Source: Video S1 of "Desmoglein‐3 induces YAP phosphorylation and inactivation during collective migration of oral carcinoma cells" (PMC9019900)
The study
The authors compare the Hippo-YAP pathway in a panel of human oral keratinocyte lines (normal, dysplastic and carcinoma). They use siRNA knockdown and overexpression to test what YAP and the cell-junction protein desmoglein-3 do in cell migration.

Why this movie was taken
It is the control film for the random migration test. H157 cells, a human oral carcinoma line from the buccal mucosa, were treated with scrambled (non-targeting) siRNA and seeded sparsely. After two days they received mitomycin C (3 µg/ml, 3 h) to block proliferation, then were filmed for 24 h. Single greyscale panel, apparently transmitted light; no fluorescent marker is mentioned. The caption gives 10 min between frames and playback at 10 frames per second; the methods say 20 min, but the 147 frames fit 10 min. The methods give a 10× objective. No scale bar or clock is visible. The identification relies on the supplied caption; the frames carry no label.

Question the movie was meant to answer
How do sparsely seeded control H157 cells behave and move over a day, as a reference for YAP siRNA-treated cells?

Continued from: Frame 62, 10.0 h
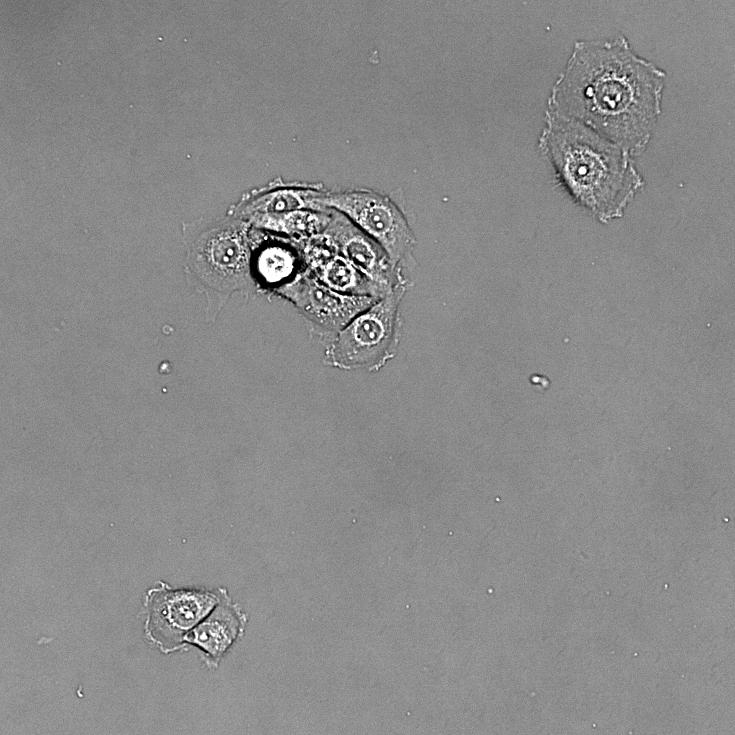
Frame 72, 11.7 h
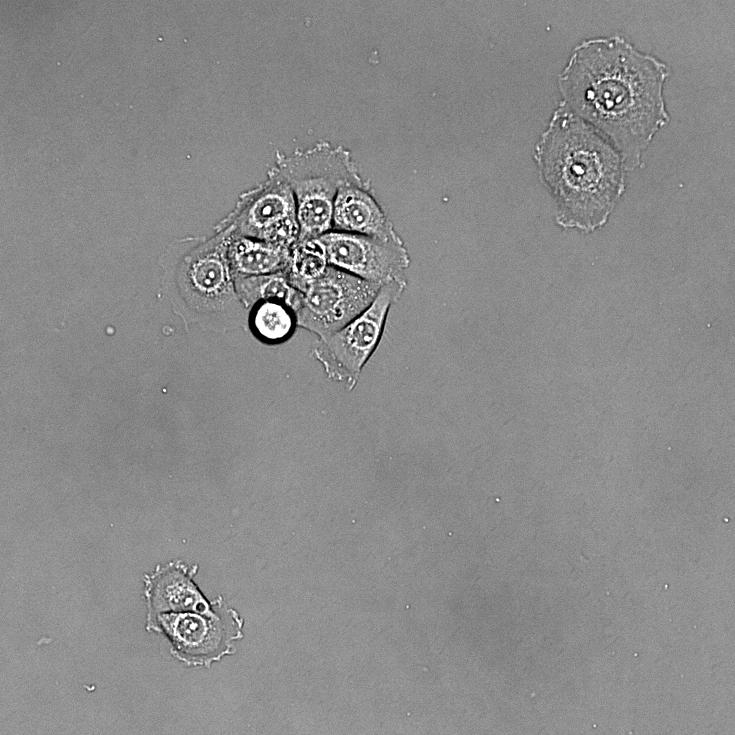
The H157 island now rearranges more than it rotates, so its junctions can remodel as well as transmit traction. An inner cell has climbed more than a nuclear diameter between two upper marginal cells, separating them by 11.2 h, and now sits behind a broad new lamella, probably its own. This breaks the neighbour order that earlier rotation had preserved. The taut arc has re-expanded, and dark, probably tense borders converge on a compact central cell. Upper cells shifted counterclockwise by roughly half a nuclear diameter while lower cells barely moved, suggesting uneven traction. The lowest cell spread, then narrowed behind a taut edge.

The unspread round cell slipped across to the lower margin, mostly between 10.5 and 11.2 h, uncovering nuclei that moved far less. That confirms loose attachment; all eleven island nuclei are now visible.

The compact pair turned counterclockwise by more than a third of a circle, junction intact, with little travel. The upper pair's cells alternately narrowed and spread in place.

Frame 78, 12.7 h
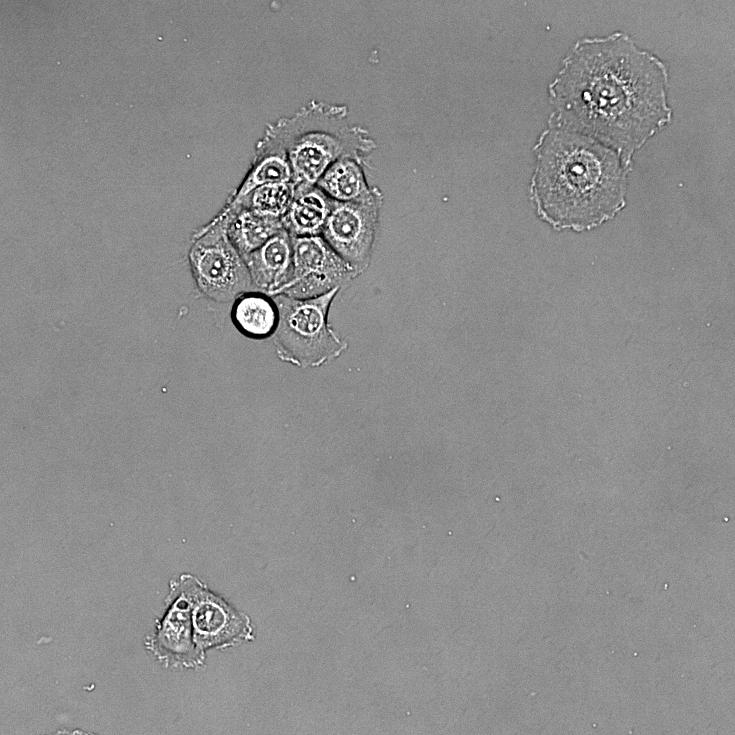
The H157 island has switched to directed collective travel: most of its nuclei move upward by about one nuclear diameter, and the group narrows along its route. The cell that had climbed between the upper marginal cells goes about one and a half diameters, mostly before 12.3 h, behind a lamella that persists throughout. That makes it a better leader candidate than the earlier cell. Followers largely keep their order, so it probably pulls through junctions, although their own traction may contribute.

The rear is less coordinated. The lowest cell flattened outward, narrowed, then after 12.2 h slid more than a diameter toward the round cell, clockwise and so against the earlier rotation. It ends with a broad lamella pointing away from the advance. The far flank cell spread very thin by 12.5 h, then contracted against the island with little travel. The unspread round cell was left at the rear margin, confirming loose attachment.

The compact pair turned another quarter circle counterclockwise, junction intact. In the upper pair, the lower cell shrank and re-spread in place.

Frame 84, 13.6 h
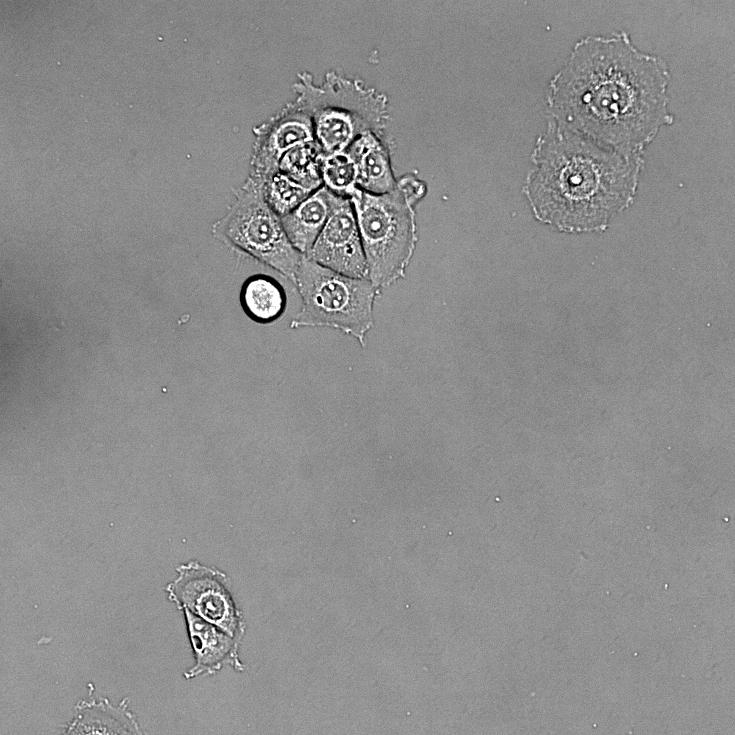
The H157 island keeps travelling as a unit, and its rear now re-engages. Most nuclei move about one to one and a half diameters up and toward the upper pair, behind the persistent front lamella. The lagging flank cell moves farthest, nearly two diameters. It spread thin, contracted over retraction fibres and re-spread, while the lowest cell repeatedly changed shape and kept pace. They now meet behind a smooth, taut edge, suggesting contact and tension re-formed across the rear. Dark borders converge on the compact central cell in a rosette-like pattern, consistent with shared tension.

The round cell followed briefly, apparently tied to the island by a strand that was last visible at 13.5 h. By 13.6 h it stands alone across a clear gap. Its earlier carriage may thus have involved a tether, not just loose resting on top, though the strand could be an island cell fold.

The compact pair turned about another sixth of a circle counterclockwise, junction intact. The upper pair barely moved, while a cell, probably from the lowest pair, is re-entering view.

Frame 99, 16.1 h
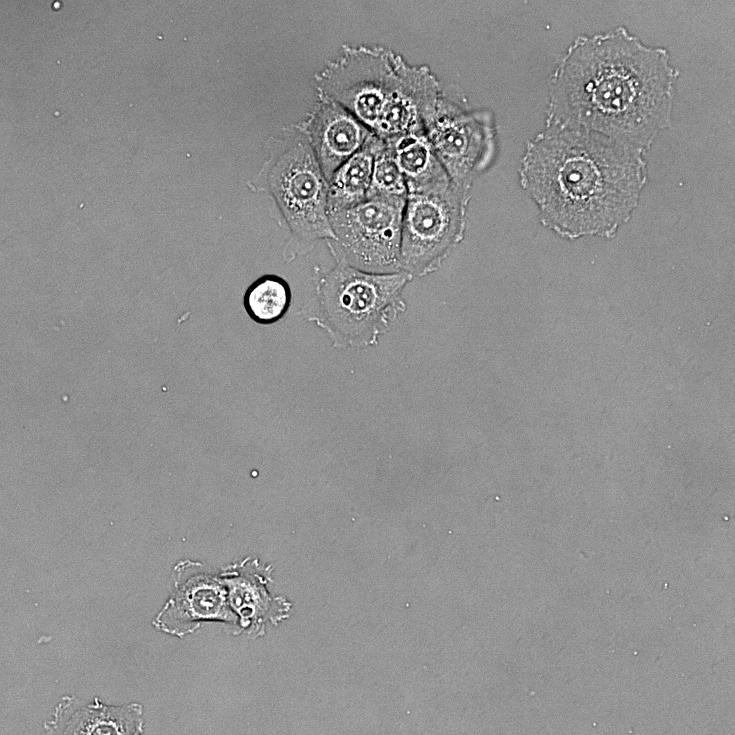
The H157 island keeps migrating as a group, but its heading has swung toward the upper pair, and about half of the gap between them has closed. The group advances by about one and a half nuclear diameters and shears slightly clockwise, by about 10 degrees, because its parts move unequally: cells on the flank facing the upper pair move two to two and a half diameters, the front cell little more than one and the lowest cell less than one. A granular inner cell moves farthest, about three, sliding up beside the front cell behind the still-persistent lamella. The rosette opens as the central cell shifts forward and rear cells flatten, consistent with junctions remodelling under traction. From about 13.8 h the leading flank also bears a large, smooth ribbon that changes shape above the substrate, either a raised membrane fold or attached debris; it lacks a ruffled edge and does not spread.

The rear re-engagement was brief: the lowest cell thinned its contact with the flank cell by 14.1 h and had separated from it by 14.6 h, but stayed joined to another neighbour. The stranded round cell barely moved, consistent with its having been carried earlier.

The compact pair turned almost a third of a circle counterclockwise, mostly before 15.3 h, then spread at both ends. The upper pair spread in place.

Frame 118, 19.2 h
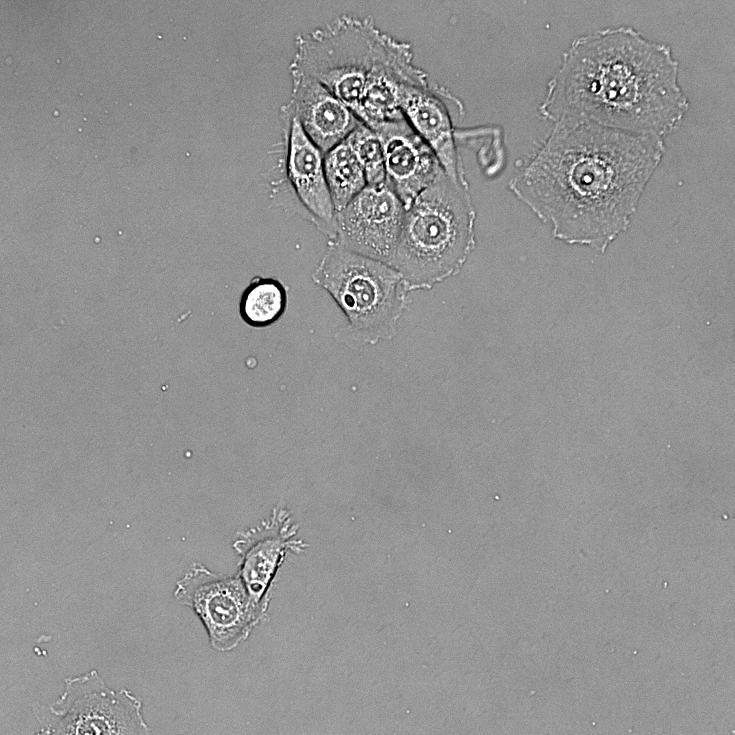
The H157 island has stopped closing on the upper pair and is being stretched. Until about 18.2 h it mostly reshaped in place; then the leading nuclei moved up and away from that pair, ending about one nuclear diameter or less ahead. The lowest cell barely advanced despite repeated spreading and contraction, so rear adhesion probably resists pulling through the retained junctions. Both side cells spread broadly, then narrowed into spindles along dark, probably tense borders, one leaving retraction fibres. The persistent front lamella may therefore pull while the flanks contract.

The hooked ribbon on the flank has lasted for hours, and its tip stayed nearly still while its cell withdrew, so it behaves as a loose membrane fold or attached debris rather than a working protrusion.

The compact pair turned an eighth of a circle counterclockwise by 16.6 h, then stalled and lengthened with opposed protrusions, favouring a tug-of-war over rotation. The upper pair spread without joining the island. The stranded cell stayed round, acquiring a small bump, perhaps a bleb.

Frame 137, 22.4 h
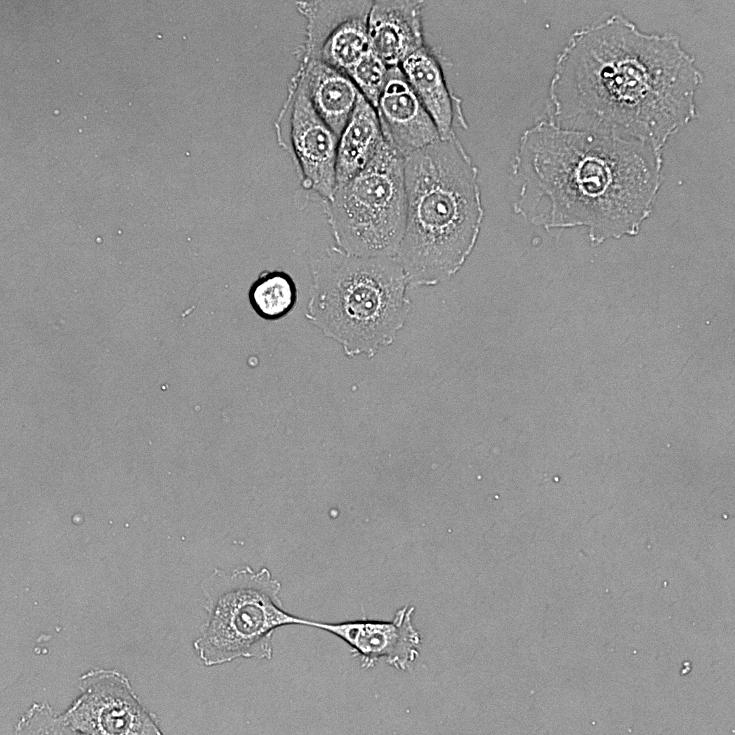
The H157 island is stretching because its front advances while its rear holds fast. Most front nuclei move about one to one and a half diameters upward, and the compact central cell about two, slipping between its neighbours. The lowest cell spreads repeatedly without advancing, consistent with rear adhesion resisting pull; its border with the cells above stays broad but fades to a faint, flat line, as the cells on both sides thin out. The left-flank cell spread, narrowed and re-spread within about 1.5 h, then drew in over probable retraction fibres. The front lamella is leaving view.

The compact pair's tug-of-war has nearly separated it. After 20.2 h, the smaller cell crawled off behind an outward-facing ruffled lamella, drawing the contact into a thin, still-unbroken tether and swinging clockwise. Both cells protrude away from it, suggesting contact-dependent repolarisation; after 21.4 h the larger cell followed by over half a nuclear diameter, perhaps pulled.

The hooked ribbon was gone by 19.7 h, so its identity stays unresolved. The upper pair spread in place; the stranded cell remained unspread.

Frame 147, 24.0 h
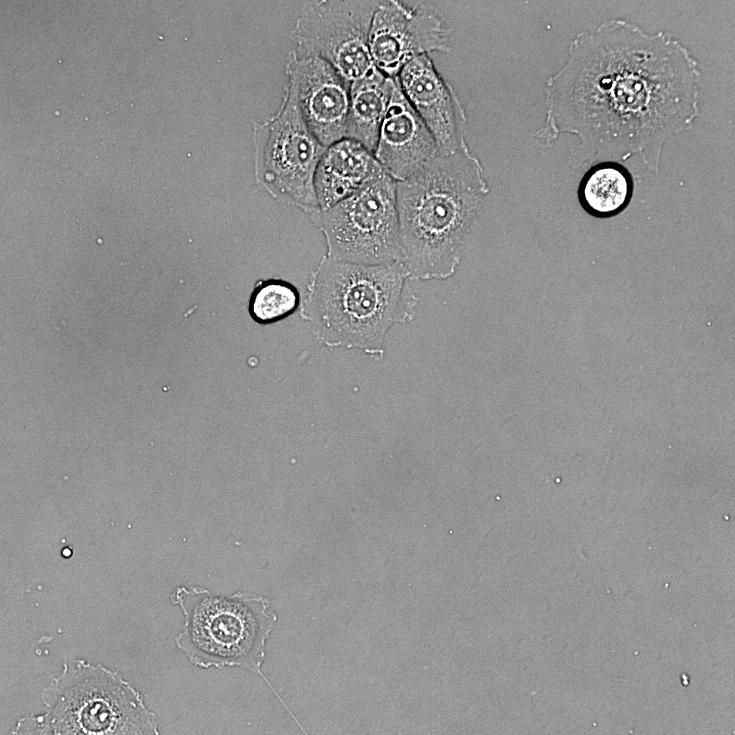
In its last 1.6 h, the H157 island gives back part of its stretch. Most upper and central nuclei slip rearward by a quarter to half a nuclear diameter, and the granular inner cell by nearly one as it compacts behind dark borders, while the anchored lowest cell stays put. Its border with the cells above opened a small gap at 23.0 h, which closed within about half an hour and left a continuous dark line. Rear adhesion and junctional tension probably outlasted front traction. The left-flank cell spreads outward.

The upper pair's lower cell rounds up abruptly between 23.2 and 23.5 h, leaving radiating retraction fibres. Its nucleus and nucleoli are still visible at 23.5 h, but from 23.7 h it is a smooth ball in which no nuclear outline can be seen, and it ends separated from its partner by a gap, perhaps bridged by strands. Losing the outline would fit mitotic breakdown of the envelope despite mitomycin, but a tall, refractile cell can also hide its nucleus, so reversible contraction and early death remain possible; no division is visible.

The smaller tethered cell keeps crawling clockwise and exits, drawing the still-visible tether into a fine thread. The larger cell then re-spreads and retreats over half a nuclear diameter, weakening my idea that its partner was pulling it. The stranded cell elongates without spreading.

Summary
H157 cells move by coupling actin-driven protrusion, substrate adhesion and contraction to junctions that mostly hold but can remodel. In the first 2.6 h, lamellae spread and collapsed within minutes, neighbours reshuffled, and some cells rounded and re-spread, but the main island barely travelled. It rotated counterclockwise from about 2.6 to 6.7 h, probably because traction was shared through junctions. From about 8 h it began to move as a unit, and after 10 h an inner cell climbed to the margin, where its long-lived lamella fronted the group. The island then stretched as its front outpaced an adherent rear cell, and recoiled slightly at the end. Its centre ended roughly five nuclear diameters from its start, with eleven nuclei still countable. The upper pair oscillated and spread in place. The compact pair turned clockwise until about 3.3 h, then counterclockwise until about 16.6 h, and finally pulled apart to a thread. At 23.2-23.5 h one upper-pair cell rounded and largely separated. I saw no division.

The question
The movie answers partly. Control cells constantly ruffle, spread and retract, but remain mostly cohesive. Net travel is modest and varies between groups: over the day the island moved about five nuclear diameters, while the upper pair's nuclei, corrected for stage drift, moved only about one and about a third before one cell rounded. The 8.2 and 12.7 h frames show the island's collective advance. Because nearly every adherent cell touches another for most of the film, it poorly represents independent single-cell migration. The companion YAP-siRNA film starts with smaller groups and some single cells, so differences between one field of each could reflect grouping as well as YAP. One field without a scale bar gives no reliable speed, and it cannot show whether junctions, YAP or desmoglein-3 caused the behaviours.

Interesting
The compact pair turned nearly half a circle clockwise by 3.3 h, then reversed and made almost two and a half counterclockwise turns by about 16.6 h, junction intact. Off-axis tractions in two polarised cells could sustain this. The early reversal argues against a fixed handedness; freely growing T84 colonies likewise rotate either way with equal likelihood, though each keeps its direction (PMC9943890). Scoring many pairs, with traction microscopy and E-cadherin or desmoglein-3 depletion, would test what sets and reverses the direction.

Many cells became broader and flatter over the day: the upper pair's footprint more than doubled, and the island's roughly doubled after its tightest packing near 5 h. Recovery from seeding or drug exposure, or mitomycin-induced hypertrophy, could explain this; cells held in cycle arrest can keep enlarging (PMC10008486), and flattening favours nuclear YAP in other cells. I am confident of the spreading, not its cause. Compare area, volume, senescence markers and YAP localisation with and without mitomycin.

The late ball formed abruptly in a well-spread cell and then showed no nuclear outline. It could be escape from the mitomycin block, early death or strong contraction; earlier rounded cells re-spread, whereas in the YAP-siRNA film a similar ball formed near 16 h, stayed round for about seven hours and then blebbed without dividing. Longer filming with a chromatin reporter and a caspase dye would separate these.

